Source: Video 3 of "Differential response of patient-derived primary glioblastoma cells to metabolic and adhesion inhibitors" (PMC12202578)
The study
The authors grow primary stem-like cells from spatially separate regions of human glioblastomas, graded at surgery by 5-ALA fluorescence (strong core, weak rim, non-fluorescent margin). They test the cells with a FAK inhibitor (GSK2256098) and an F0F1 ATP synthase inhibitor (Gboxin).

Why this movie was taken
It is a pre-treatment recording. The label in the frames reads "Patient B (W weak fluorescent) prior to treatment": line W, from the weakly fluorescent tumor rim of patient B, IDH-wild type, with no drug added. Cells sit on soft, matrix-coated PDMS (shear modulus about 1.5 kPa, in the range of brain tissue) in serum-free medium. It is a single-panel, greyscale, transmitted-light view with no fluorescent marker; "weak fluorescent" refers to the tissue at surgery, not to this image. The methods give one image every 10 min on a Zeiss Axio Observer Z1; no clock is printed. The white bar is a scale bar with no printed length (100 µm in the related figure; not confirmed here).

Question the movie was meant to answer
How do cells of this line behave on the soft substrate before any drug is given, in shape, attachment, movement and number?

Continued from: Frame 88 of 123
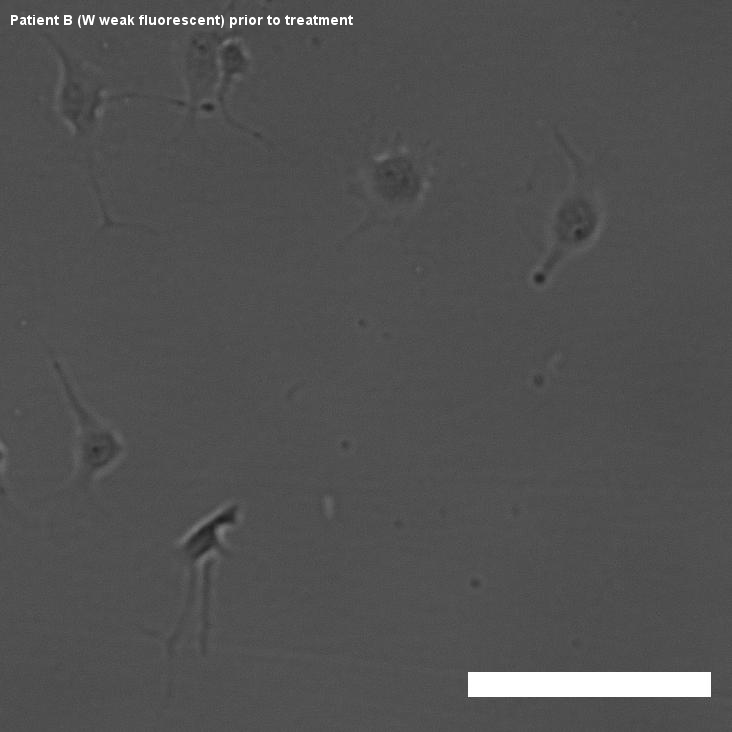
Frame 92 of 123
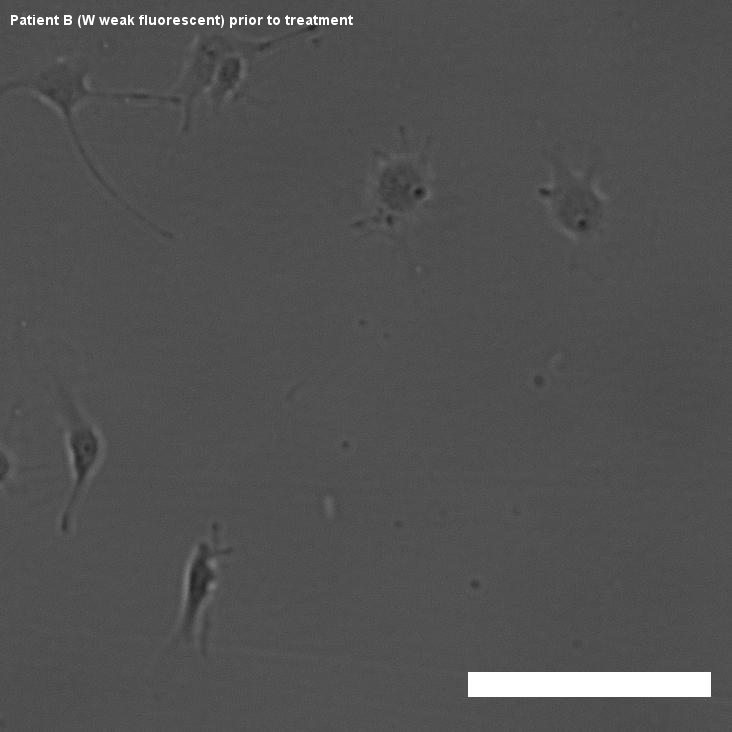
The cells reverse direction again within tens of minutes, but this time one body follows its new axis. The long forked process of the cell on the bare strand thins to a faint line within 10 minutes, yet can still be made out at 20, as expected of a retraction fiber whose tip stays attached. Meanwhile the cell tries a short knob-tipped arm on the other side and drops it by 30. It then draws into a spindle beside the strand while its body moves about a cell width along it. That fits contact guidance, though this cell's earlier departures from the strand argue against strict steering. Its neighbor builds a lower process within 20 to 30 minutes as its upper one fades, then starts shortening it.

The upper daughter replaces its forked process with a smooth curved arm about two-thirds of a scale bar long, probably stiffened by microtubules. The tip ends near the old right branch, suggesting that this branch was kept and reinforced. The dense knob at the contact stayed with this cell's right arm, which still meets the faint top cell.

The right-hand cell loses its bipolar shape, growing and withdrawing a thick arm; the spiky top cell stays put. No cell divides.

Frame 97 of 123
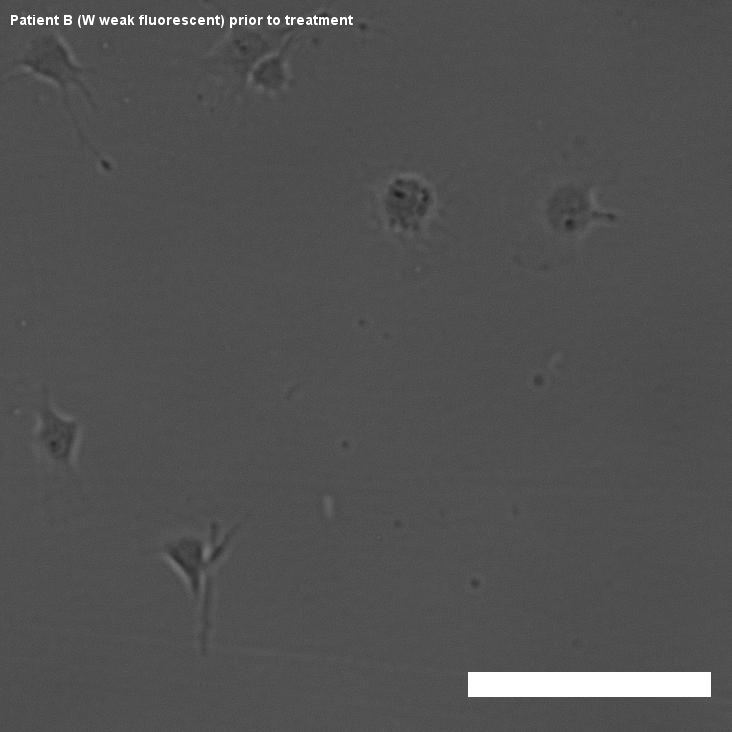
Retraction now dominates, and it breaks a cell-cell contact. The upper daughter's right arm lets go of the faint top cell within about 20 minutes and shrinks to a knobbed stub 10 minutes later, so any adhesion there was too weak to hold. Its long curved arm first thins and straightens, as if under tension, with its tip nearly still. Then it shortens by about 0.4 scale bar in the last 20 minutes behind a dense knob. The tip's adhesions probably yielded to myosin pulling; the reinforcement I suggested for that arm did not last.

The cell on the bare strand sends out a long lower-left process within 10 minutes, along much the same line as its earlier forked one, perhaps reusing matrix or remnants there, and loses it by 30. It then becomes triangular, with an arm crossing the strand, and its body shifts off to one side. Contact guidance by the strand is again at most transient.

Its neighbor withdraws its lower process, then its upper one, and re-spreads into a four-cornered shape. The right-hand cell grows, then shortens, one arm. The top cell ends as a granular disc, still without the bright edge of the dividing cell, so another temporary retraction is likelier than mitosis. No cell divides; one leaves at the left edge.

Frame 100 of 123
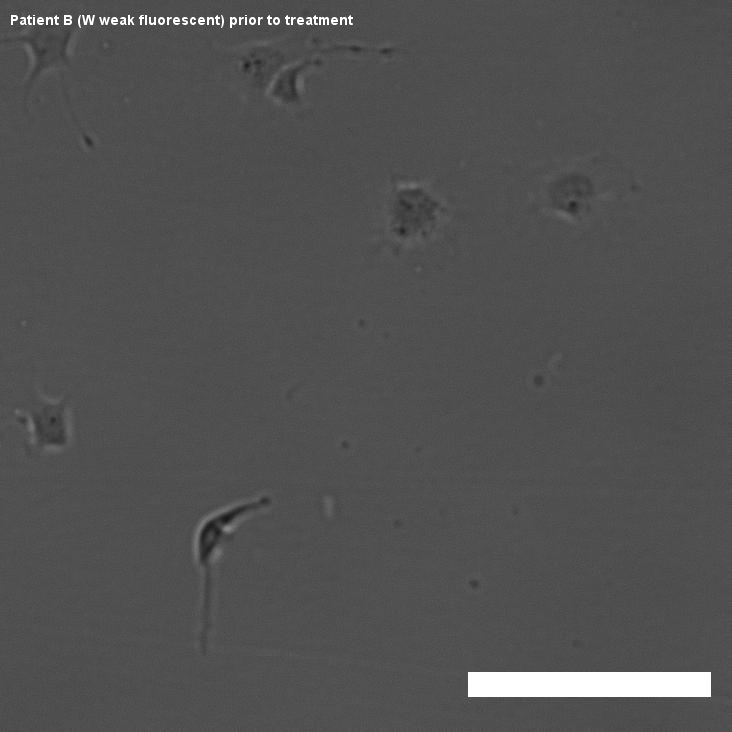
The cells return to extension, and the top cell spreads again: its granular disc sends out a fine downward process within 10 minutes, drops it, then becomes a spiky polygon, one more rounding that reverses without division.

The cell on the bare strand loses its upper-left process between 10 and 20 minutes, draws into a crescent at the strand's end, then builds a thick, knob-tipped arm to the upper right. Its bent outline suggests tension between that arm and the strand, which does not visibly bend. Its neighbor extends and withdraws a lower arm within 30 minutes, becoming four-cornered with a stubby left arm.

The upper daughter's long arm retracts only about 0.1 scale bar, far slower than before. New arms spread around its body, so its tip has perhaps regained some grip or the pull has weakened. The right-hand cell loses its arm and broadens faintly. Among the paired top cells, a beaded process lengthens rightward; its owner is unclear. No cell divides.

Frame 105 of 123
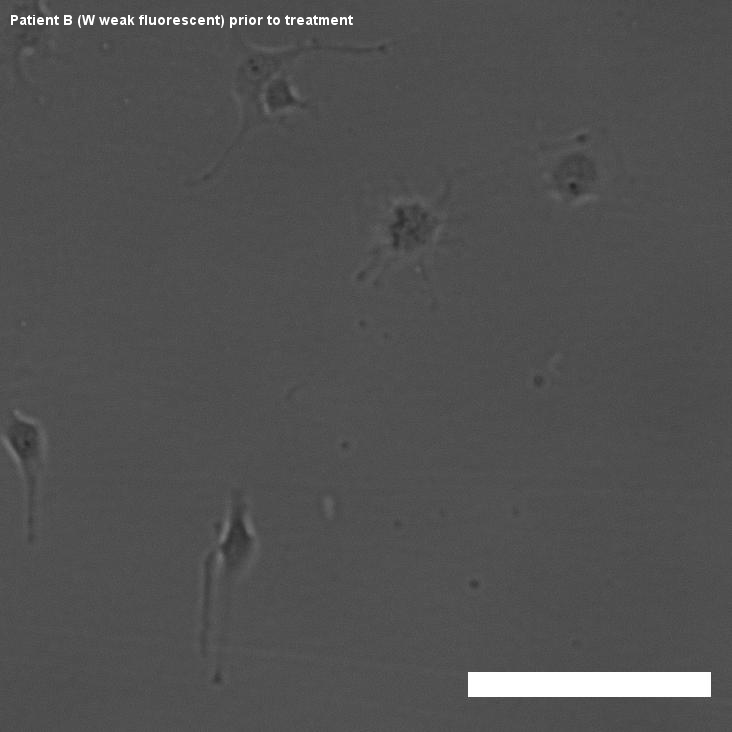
The cells redirect their arms again, and one body follows. The cell on the bare strand drops its upper-right arm within 30 minutes while a new process grows beside the strand, passing its lower end by 40 minutes. The body flows across the strand as two joined lobes, then gathers on the other side as one diamond, so this is not division. The strand stays fixed. Its close parallel process allows contact guidance, though the neighbor, well away from the strand, also sends a process the same way in the last 20 minutes.

The upper daughter's tip did not hold: it retracts about a third of a scale bar over 40 minutes, probably pulled in by myosin, as the body slides partly out at the top edge. Of the paired top cells, the flatter one now appears to own the beaded process and grows another down and left. The right-hand cell grows and loses a thick arm within 30 minutes; the top cell's early arm is equally brief. No cell divides.

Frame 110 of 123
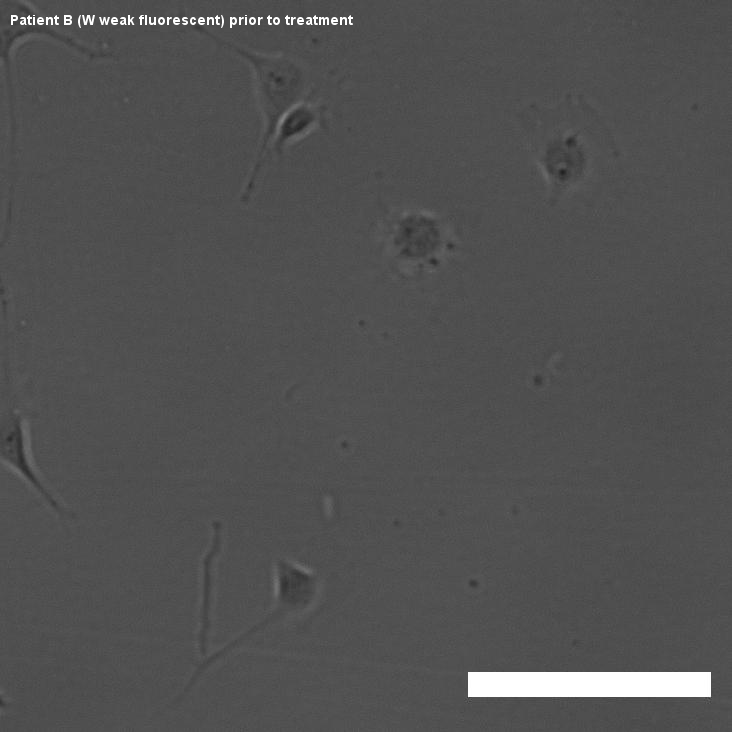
The cell on the bare strand breaks free of it and keeps going, one of the clearer body displacements so far. It leaves the strand within 10 minutes and travels about 0.3 scale bar down and away over the interval. Its long process lags behind: the tip moves on by about 0.1 scale bar as the cell leaves, then stays nearly still for about 30 minutes, as expected of a trailing tail anchored by adhesions. In the last 10 minutes that tip creeps a little farther beyond the strand's lower end, so it probably still grows. Swinging away from the strand argues further against sustained contact guidance.

At the left edge, the upper daughter, if this is the same cell, drives a process downward by about 0.8 scale bar while the neighbor extends one upward by about half a scale bar. Their ends approach to about a fifth of a scale bar without visibly meeting; chance alignment is possible. The neighbor also starts a lower arm.

The right-hand cell drops two brief arms, then spreads a faint fan that is still present at the end, its edge gathering into short ridges; this is probably an actin-rich lamella that has begun to fold back. The flatter paired cell replaces its arms, and the top cell becomes a disc again. No cell divides.

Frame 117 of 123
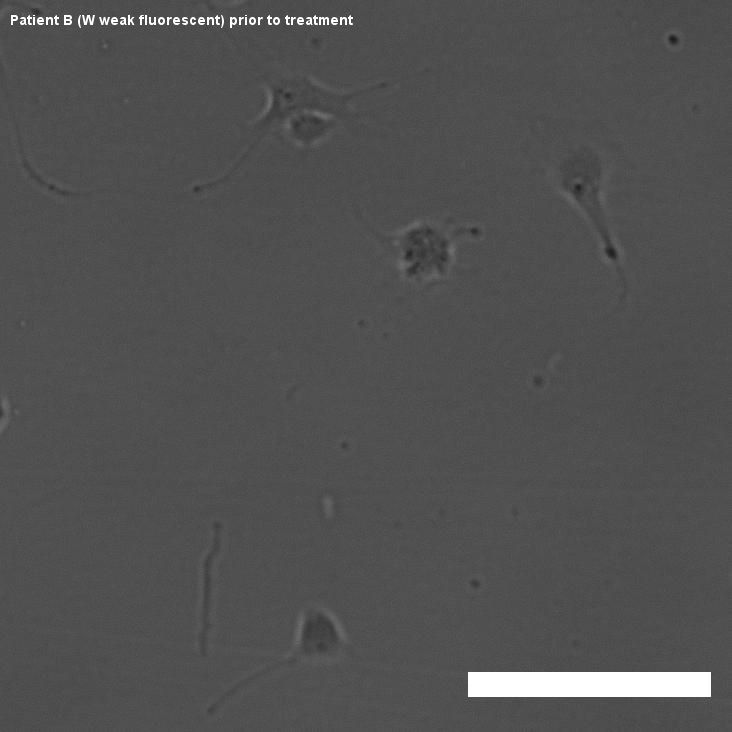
The cell that left the bare strand keeps moving, drifting another 0.2 scale bar or so down and away in 70 minutes. Its process first shortens by about that much within 20 minutes, as the body sharpens into a triangle, then extends again. Over the last 20 minutes its knobbed tip holds nearly still while the body rounds and moves off, so the process is probably both a probe and a partly anchored tail.

The two ends that approached at the left edge disengage within 10 to 20 minutes, favoring chance alignment over contact. The neighbor then mostly slides out of view, while the presumed upper daughter swaps a horizontal arm for a curved one reaching down.

The right-hand cell becomes star-shaped, then builds a downward process nearly half a scale bar long in the last 20 minutes; its dense bulge may be cytoplasm or organelles moving along the shaft. The flatter paired cell grows opposing arms beside its compact partner. The top cell re-sprouts spikes, again arguing against mitosis. No cell divides.

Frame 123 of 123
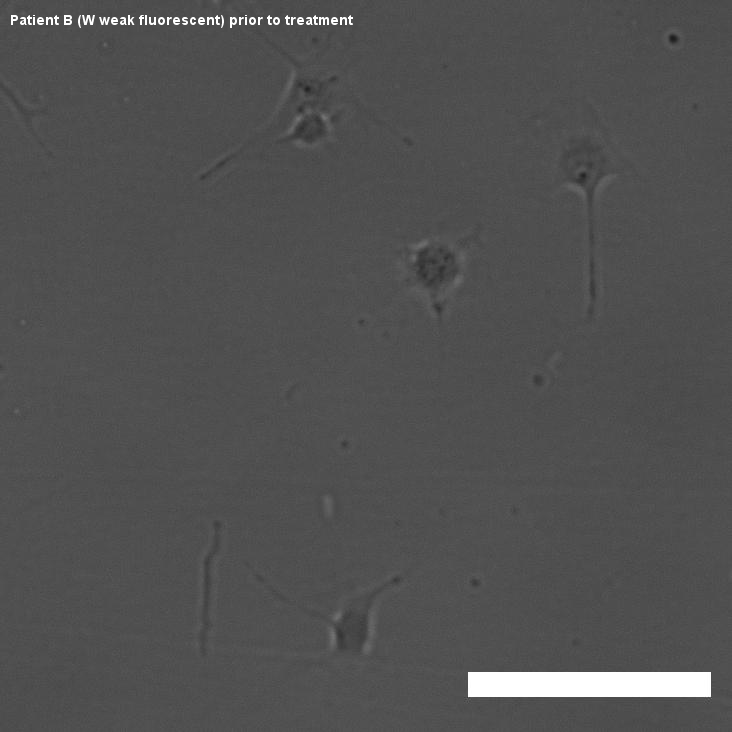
The cell that left the bare strand reverses its polarity as the recording ends. It pulls in its trailing process within 30 minutes, compacts, sends an arm toward the upper left over the next 20, then adds one toward the upper right. Its body shifts only about 0.15 scale bar, so its directed run has slowed.

In the right-hand cell, the dense bulge moves some 0.2 scale bar outward to near the process tip, supporting cargo or cytoplasm moving along the shaft. The shaft swings and straightens, probably under tension. The top cell replaces short arms almost every 10 minutes, staying compact without dividing. The paired cells remain together while the flatter one grows a fine right arm. The upper daughter's process branches as it retracts.

Over about 20 hours, one division is seen. The untreated baseline is therefore attached, highly dynamic cells that probe constantly, divide rarely and travel slowly: each small step looks minor, yet the five cells that could be followed for most of the recording gained about one scale bar apiece.

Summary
These glioblastoma cells hold the soft gel at a few points and constantly rebuild their arms. Actin and microtubules presumably extend them, myosin pulls them back, and adhesion turnover sets which ones last; none of these molecules is visible here. The left star-shaped cell rounded up by about 0.5 h, cleaved by 1.0 h, and its daughters were re-spreading by 1.3 h. The daughters' bridge parted at roughly 4 h, and both then moved apart. Afterwards cells became star-shaped, spindle-like or compact within tens of minutes, contacts mostly broke, and apparent mitotic roundings reversed. The cell on the strand left it at about 17.5 h, traveled for nearly 2 h, then reversed polarity near the end.

Small steps add up over the whole recording. Five cells could be followed for 14 to 20 h, and each ended about 0.9 to 1.3 scale bars from its start. The bottom cell, later the strand cell's neighbor, went farthest, from the lower edge up to the left edge. The right-hand and top cells went in roughly opposite directions while the strand and gel specks shifted by only a few hundredths of a scale bar, so stage drift cannot explain it. If the bar is 100 µm, net speeds are about 4 to 8 µm per hour: slow migration beneath fast probing.

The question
Partly answered. Shape and attachment are clear: untreated cells stay anchored and switch repeatedly between star, spindle and compact forms (frames 1, 56, 82, 97, 123). Movement is clear in kind: arms turn over in tens of minutes, while bodies accumulate travel over hours, with occasional faster runs (frames 105 to 117). In earlier work on lines sampled in the same way, cells from weakly fluorescent and non-fluorescent tissue adhered less well and migrated faster than those from the strongly fluorescent core (PMC7415261); this single movie cannot test that. Number is poorly answered. One division is seen (cleavage by frame 7, separation by frame 27), but other changes come from cells crossing the edges, so no growth rate follows. Visible cell death was not noted. A handful of cells, an unconfirmed scale and no treated recording of this line here mean that it cannot show drug effects or represent the whole line.

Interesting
1. Slow travel under rapid arm turnover. All five followed cells gained ground through many polarity changes. In other patient-derived glioblastoma cells, imaging combined with a model suggests that poorly coordinated arms pull against each other and reduce net travel (PMC13606977); the same may happen here. The displacement is fairly certain, the mechanism a guess. Tracking many nuclei over days with traction imaging would test it.

2. Repeated reversible compaction. Several cells became discs and re-spread without dividing, so rounding alone would overcount mitosis or drug toxicity. Appearance separates the two here: the dividing cell became a dense, bright-edged sphere with at least twice the contrast of any compact disc measured. Elsewhere, partial loss of adhesion makes non-dividing cells round up through actomyosin (PMC10165398), a plausible but untested cause. A myosin activity reporter, an adhesion label and a cell-cycle marker would test this.

3. Knobbed arms and a moving bulge. Knobs tipped many processes, and the right-hand cell's bulge moved outward during the last hour. They could hold adhesions, returning membrane, or mitochondria supplying local ATP. The outward movement is fairly certain, the contents unknown. Live mitochondrial, membrane and paxillin labels, with brief microtubule disruption, would distinguish these.

